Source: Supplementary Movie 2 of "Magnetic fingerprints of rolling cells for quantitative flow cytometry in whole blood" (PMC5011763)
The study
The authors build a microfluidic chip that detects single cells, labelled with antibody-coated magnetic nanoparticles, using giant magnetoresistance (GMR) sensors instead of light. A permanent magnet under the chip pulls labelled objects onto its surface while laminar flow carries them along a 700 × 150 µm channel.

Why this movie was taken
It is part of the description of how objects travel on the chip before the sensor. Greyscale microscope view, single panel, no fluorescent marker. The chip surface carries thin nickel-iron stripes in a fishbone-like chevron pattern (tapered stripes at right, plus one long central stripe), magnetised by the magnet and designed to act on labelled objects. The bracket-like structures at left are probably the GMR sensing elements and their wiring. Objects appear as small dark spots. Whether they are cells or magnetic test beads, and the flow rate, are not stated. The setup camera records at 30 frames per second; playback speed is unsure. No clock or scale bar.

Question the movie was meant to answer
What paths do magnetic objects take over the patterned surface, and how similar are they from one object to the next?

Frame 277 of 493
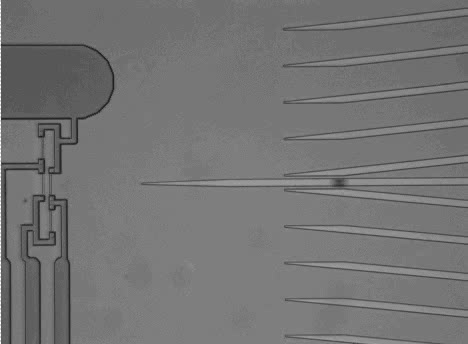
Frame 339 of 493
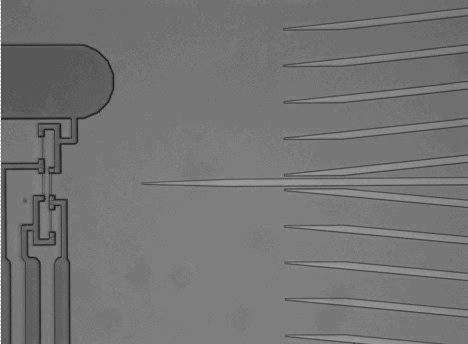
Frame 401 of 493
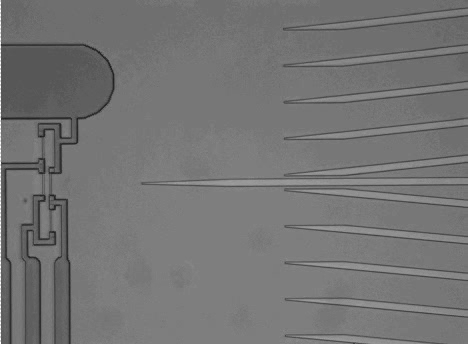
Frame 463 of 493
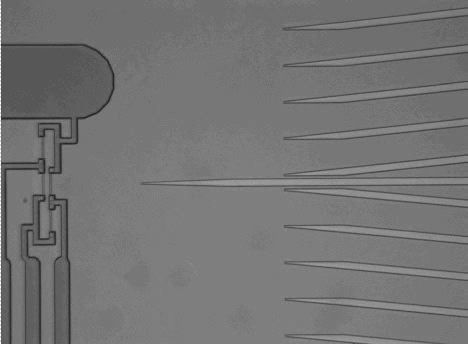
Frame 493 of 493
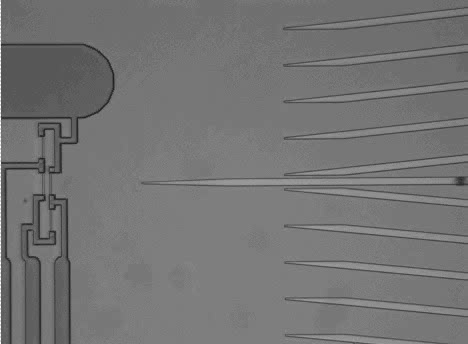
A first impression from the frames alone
Objects differ more in speed on the stripe than off it: the slowest one gains most on release. Seen: between frames 352 and 366 the leader covers clearly less stripe than the first follower in the same frames, so image timing cannot explain it. Past the tip the leader nearly doubles its pace, while each of the pair gains only about a quarter. Inference: off-metal speeds look closer together than stripe speeds, so the difference may come from stripe-specific drag (magnetic pull and floor contact) rather than from size or height in the flow. If so, the ratio of stripe pace to free pace could be an optical readout of magnetic load for each object. One strong case, plus the built-in coupling of a ratio to its denominator, limits confidence.

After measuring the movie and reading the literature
One slow object on magnetic rail catches up
One of 14 tracked magnetic objects rolled about a quarter slower than its neighbours along a metal guide stripe but matched them on the first bare stretch past its tip; the cause was not tested, one fast object did not fit, and a second movie showed the reverse pattern.

Objects roll in single file along a nickel-iron stripe, leave its tip and cross bare chip to the sensor. The first reader said a slow leader gains far more speed on release than the pair behind it, and linked this to magnetic drag. The cause cannot be tested here: no movie gives the magnetic moment of a tracked object, graded labelling or an unmagnetised stripe.

The observation holds for 1 of 14 objects. The file repeats camera images unevenly, so I tracked position per distinct image. In the same images the leader moved at 0.67-0.81 of the followers' speed on the stripe, in 11 of 11 comparisons; the two followers agreed within 5 % in 7 of 7. On bare chip the leader made 42.8 px per image and the pair 42.1-44.9. All 14 objects speed up past the tip, 13 by 1.14-1.33 and the leader by 1.54.

The wider claim, that speeds differ more on the stripe than off it, is fragile. Spread was 9.3 % on and 4.5 % off (p=0.008), and not because stripe speeds average more steps. Yet without the leader p=0.07, and without the leader and fast object 6 the difference is gone (p=0.65). The link between gain and slowness (rho -0.87) has built-in coupling.

What might hold the leader back? Its blob size and first bare speed are ordinary, so size or height in the flow is disfavoured. Hindrance specific to the stripe fits best, whether magnetic pull or plain stickiness (inference, about 55 % together). Three mildly slow objects (9, 10, 14) also return towards the average; a fourth, 13, hardly changes. Against it, the leader is slow again over the sensors (about 0.89, one step) and its speed drifts along the stripe. Object 6 is fast in every zone and slightly taller, as a larger object or doublet would be.

Movie 1 goes the other way: 2 of 2 fluorescent objects move equally fast, then diverge to 59 and 46 px per image past a probable but unseen tip. Movie 3 hides its objects in blood. The pattern repeats in 0 of 2 movies.

The source paper plots velocity only at the sensor and explains it by size and drag; its other figures show nothing on stripe speed. The nearest paper opened, PMC11051966, reports wide sensor velocities and suggests bumping at the rail tip. Strips that slow cells by bead load are known. What is left is the on/off-rail comparison for one object, an expected effect with one strong case.

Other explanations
1. Size or height in the flow shear: disfavoured for the leader (ordinary blob, ordinary first bare speed), about 15 %, though 0.89 at the sensors leaves room for it. Favoured for object 6 (fast everywhere, 8.1-8.3 px tall).
2. Non-magnetic adhesion or surface difference between stripe and bare chip: about 20 %, not excluded.
3. Transient sticking or an uneven-label rolling phase: about 15 %; the leader's drifting speed fits.
4. Uneven image timing: excluded for the stripe deficit. The bare speeds use single intervals (scatter 3.7 %); some long intervals needed a judged correction.
5. Pushing or dipole interaction with the pair: unlikely; gap over 80 px, and the leader was already slow before they entered (frames 342-352).
6. Extreme-value selection for the population claim: not excluded; the difference vanishes without the leader and object 6.

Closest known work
PMC11051966 (2024; opened by keyword): nearest. Same chip type with NiFe chevron rails; sensor velocity CV 0.34 at 30 uL/min; suggests that bumping at the rail tip accelerates cells and that aggregates formed on the rails pass faster. Left as new: speed of the same object on and off the rail.
PMC5011763 (source; opened): velocity at the sensor only, explained by diameter.
PMC12838995 (MagSculptor; opened by keyword): soft-magnetic strips slow and capture cells by bead load against drag and friction, with modelled velocity changes at strips. Same principle; transverse barriers, readout is capture position.
PMC12844116 (opened by keyword): lateral velocity governed by bead load; different geometry.
PMC4701312 (abstract only): bead velocity over stripe-patterned films depends on field and gradient; field pulses, not flow.

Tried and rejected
First kymograph used the wrong rows. First linking fragmented tracks through codec repeats; redone. First stripe/bare correlation (r=0.87) omitted the leader and object 9 and was inflated by one long interval for object 6; corrected. Movie 1 brightness as a load proxy rejected: pixels at or near saturation in over 90 % of images, window sums similar. Object 0 set aside (irregular early images). Averaging over more stripe steps than bare steps was tested as an artefact and does not explain the spread difference.

